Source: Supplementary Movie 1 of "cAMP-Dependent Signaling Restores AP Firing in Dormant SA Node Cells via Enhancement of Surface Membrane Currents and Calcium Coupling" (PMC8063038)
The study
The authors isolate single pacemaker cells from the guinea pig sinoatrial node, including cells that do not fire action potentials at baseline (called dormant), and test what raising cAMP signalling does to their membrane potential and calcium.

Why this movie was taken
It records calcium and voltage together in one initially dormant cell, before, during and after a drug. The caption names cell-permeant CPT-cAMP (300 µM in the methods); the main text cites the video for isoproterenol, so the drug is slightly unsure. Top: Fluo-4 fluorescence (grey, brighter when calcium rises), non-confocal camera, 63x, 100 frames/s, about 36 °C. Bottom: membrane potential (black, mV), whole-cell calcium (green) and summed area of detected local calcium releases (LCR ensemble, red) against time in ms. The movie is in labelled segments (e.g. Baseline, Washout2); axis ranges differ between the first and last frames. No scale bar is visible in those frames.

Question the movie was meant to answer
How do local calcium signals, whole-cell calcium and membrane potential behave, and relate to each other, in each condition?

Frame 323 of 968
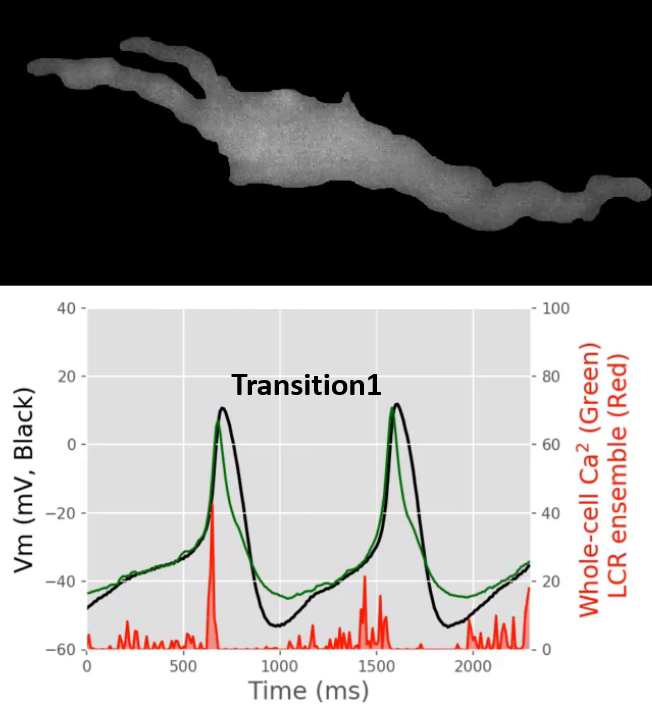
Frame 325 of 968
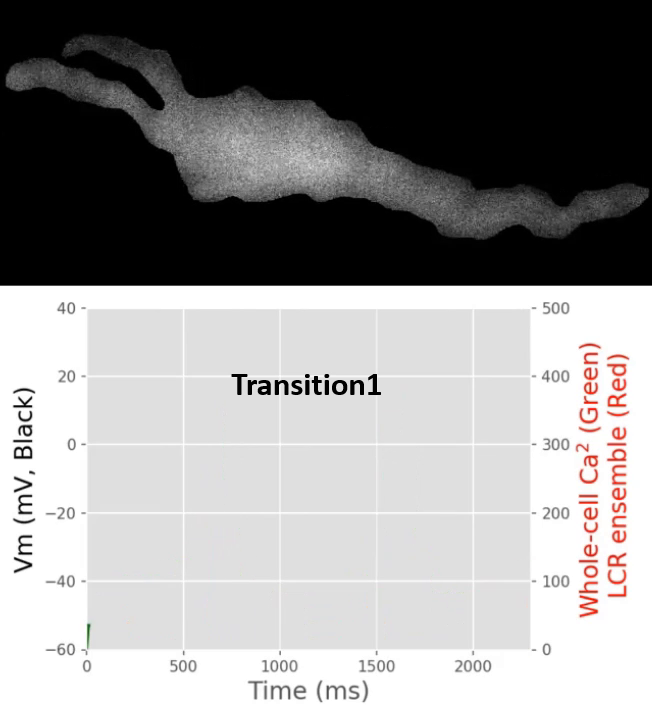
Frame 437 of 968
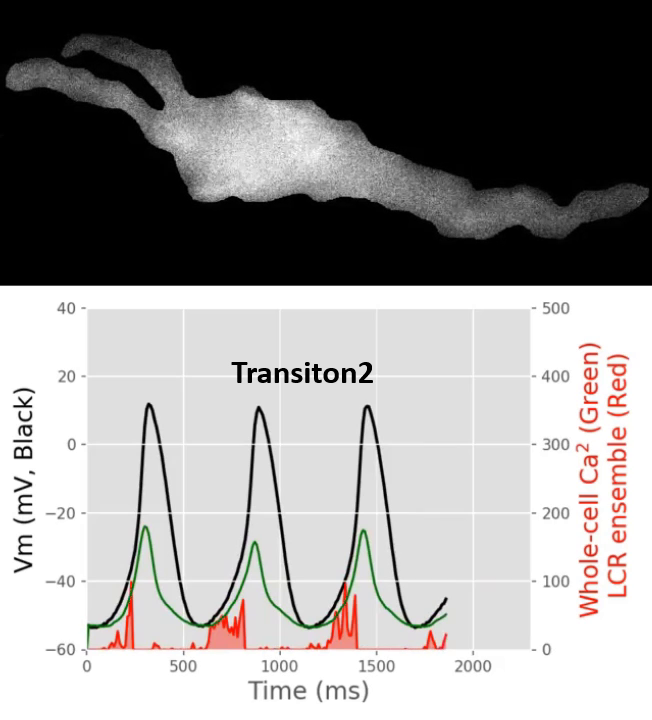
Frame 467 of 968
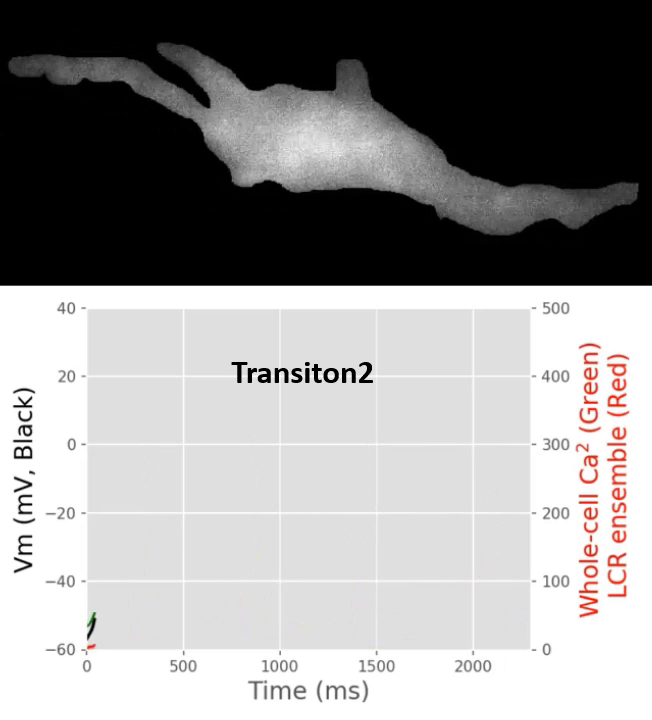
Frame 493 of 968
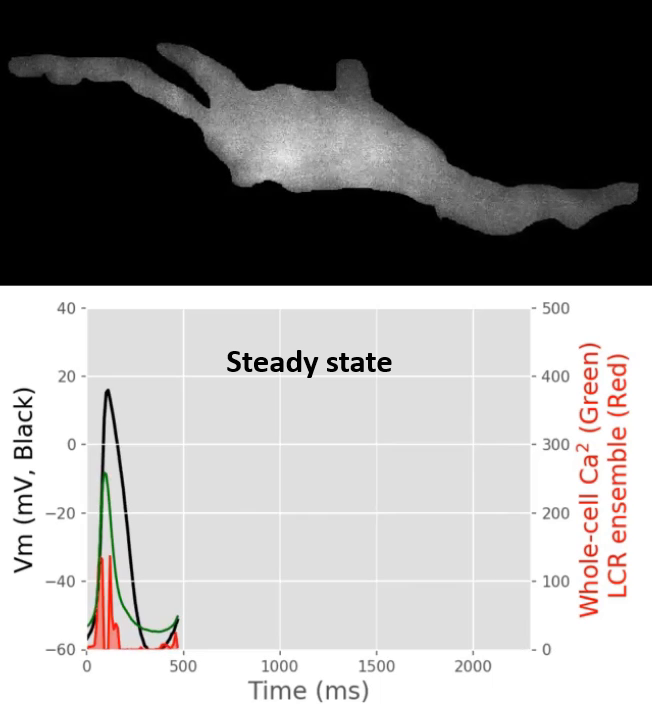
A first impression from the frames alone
More diastolic release is followed by a smaller calcium transient, with a damped large-small-large-small pattern. Seen: Transition2 calcium peaks read roughly 180, 157, 175 and 168. The voltage peaks vary by only about 1 mV, and the second is the lowest. Before the smallest transient, LCRs form the longest plateau of the segment, about 630 to 820 ms. Before the largest they are brief. The third and fourth are intermediate. Known: diastolic release can unload the store, and calcium transients in heart cells can alternate when refilling lags. Inference: during the drug transition LCRs may both help start the beat and cost the next transient, and the store may settle to a new load through damped alternation. The beat interval stays near 560 to 570 ms, so the membrane hides this exchange. Only four beats are available, and the values are read by eye.

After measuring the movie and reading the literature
Early calcium release before smaller calcium beats
In one heart pacemaker cell just woken by a drug, calcium peaks went large, small, large, small, large, and the two smallest followed release that began early rather than simply more release, but a later beat in the same cell broke that link, so it is not a rule.

The tests that would settle this (store load, release flux, fixed voltage, many beats) cannot be run on the movie, and the one that could be run, the same measures in steady state, came out against a general rule.

A dormant guinea pig pacemaker cell begins to fire when cAMP signalling rises. In its second transition segment the calcium transients go large, small, large, small. Digitised peaks are 178.8, 155.5, 173.0 and 164.5, while voltage peaks span under 1 mV. Fig. 5C of the paper plots the same recording and adds a fifth beat, large again. The peak pattern is real and in print, but random values would alternate this way in 27% of five-beat runs.

The claim that more diastolic release brings a smaller transient fails as stated. Integrated LCR area before the peaks is 5398, 9361, 9972 and 8557; the beat with most has the second-largest transient, and the correlation changes sign with the window.

Timing does better in this segment. In 4 of 4 beats of one cell, the earlier LCRs first cross threshold, the higher calcium stands 100 ms before the peak, the longer voltage takes from -45 to 0 mV, and the lower the peak. In the smallest beat, a focus at the cell edge lights first and spreads.

Four results weaken this. In steady state one of five beats starts LCRs much earlier than the rest, with three to six times their early LCR mass, and still reaches 246.8 against about 250. Counting only the last continuous LCR block loosens the order. The fifth transition beat looks late only if a small early event is ignored. And the calcium integral also falls, by 5-10%, with the peak, so release is not merely spread out.

My best account, limited to this segment and held at about 35%, is poorly synchronised ignition: release that starts early leaves less to fire together at the upstroke. The mechanism is untested. Partial store unloading, L-type channel inactivation during the slow climb, and chance all remain. LCR onset and the calcium foot come from the same fluorescence, so their agreement is partly built in.

The nearest paper I opened, PMC3695077, links beat-to-beat LCR timing to cycle length. What is left here is a possible link to the next calcium peak, seen in one short segment. The source passages I read do not discuss it. The useful next step is a long transition record, with LCR delay counted from the previous peak.

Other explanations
1. Store cost (first reader), about 25%. FOR: early LCR mass (>100 ms before the peak) is negatively related to the peak, r = -0.85, n=4; the calcium integral is lowest in beat 2 under every window and base. AGAINST: total mass fails on beat 3; the steady-state beat with 3 to 6 times the early mass is nearly full-sized; LCR area is not released calcium; store load not measured.
2. Membrane-led, about 15%: a slower diastolic climb inactivates L-type current and weakens the trigger. FOR: voltage peak and -45 to 0 mV time follow calcium peak, r = 0.99 and -0.99, n=4. AGAINST: voltage peaks differ by under 1 mV; in steady state the relations are weak (r 0.38 and -0.22, n=6); direction of cause not separable.
3. Chance ordering with no special link between timing and peak, about 20%. FOR: 27-42% of random runs alternate; p = 0.083 at best; many measures tried; no repeat in steady state. AGAINST: several partly dependent measures agree in order. As the account of the alternation alone I give it about 65%.
4. Artefact, about 5%. Up to 54% of displayed cell pixels saturate at peaks, but the plotted trace does not, and Fig. 5C shows the same peaks. Sampling at 10 ms costs under 2% at a width of 119 ms (inference). The detector drops to near zero at each upstroke, so total LCR mass is cut off by the upstroke itself; that weakens mass as a measure, not the peak pattern.

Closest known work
Nearest opened: PMC3695077 (Monfredi 2013; opened by keyword). Same: stochastic LCR timing varies per beat in SA node cells and matters for the next beat. Differs: its outcome is cycle length; here intervals between voltage peaks stay at 564-570 ms over three intervals while LCR delay after the previous calcium peak is 332, 394, 342 ms. Left as new: only a possible link from LCR start to the next calcium peak in one drug-transition segment.
PMC10150214 (review; opened by keyword): SR load as beat-to-beat memory, robust LCRs deplete it more. Same store idea; differs in being about intervals.
PMC5562330 (model; opened by keyword): with weak SR pumping, premature releases come from incompletely filled stores; stronger pumping synchronises LCRs. Same idea of early release; differs in comparing pumping levels, not successive beats.
PMC5612473 (guinea pig LCRs; opened by keyword): LCR period tied to cycle length; no peak relation found in the passages.
PMC8997967 (dormant mouse cells; opened by keyword): LCR synchronisation needs Cav1.3; no beat-by-beat peak relation found in the passages.
PMC3563653, PMC8539281 (not opened, abstract openings only): calcium alternans in rabbit and rat ventricular models, linked to release refractoriness.

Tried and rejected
Total LCR mass as predictor: beat 3 breaks it, and the sign depends on the window. Conserved release per beat: withdrawn, since the integral falls 5-10% with the peak. Early onset as a general rule: the steady-state beat at 961 ms contradicts it; the later steady-state peaks fall from about 250 to 233 with ordinary LCR onset. Exact onset order: holds for first threshold crossing, not for the last continuous block. Truncated first diastole: the record starts near the minimum voltage about 298 ms before the peak, so the window is comparable, although detector start-up cannot be excluded. First voltage peaks were contaminated by the segment label and redone. Cell pixels for peak size: saturated, and only every second movie frame decoded. Fig. 4B-C as a second cell: LCRs too continuous to give an onset. Frame 465 is a splice blank.

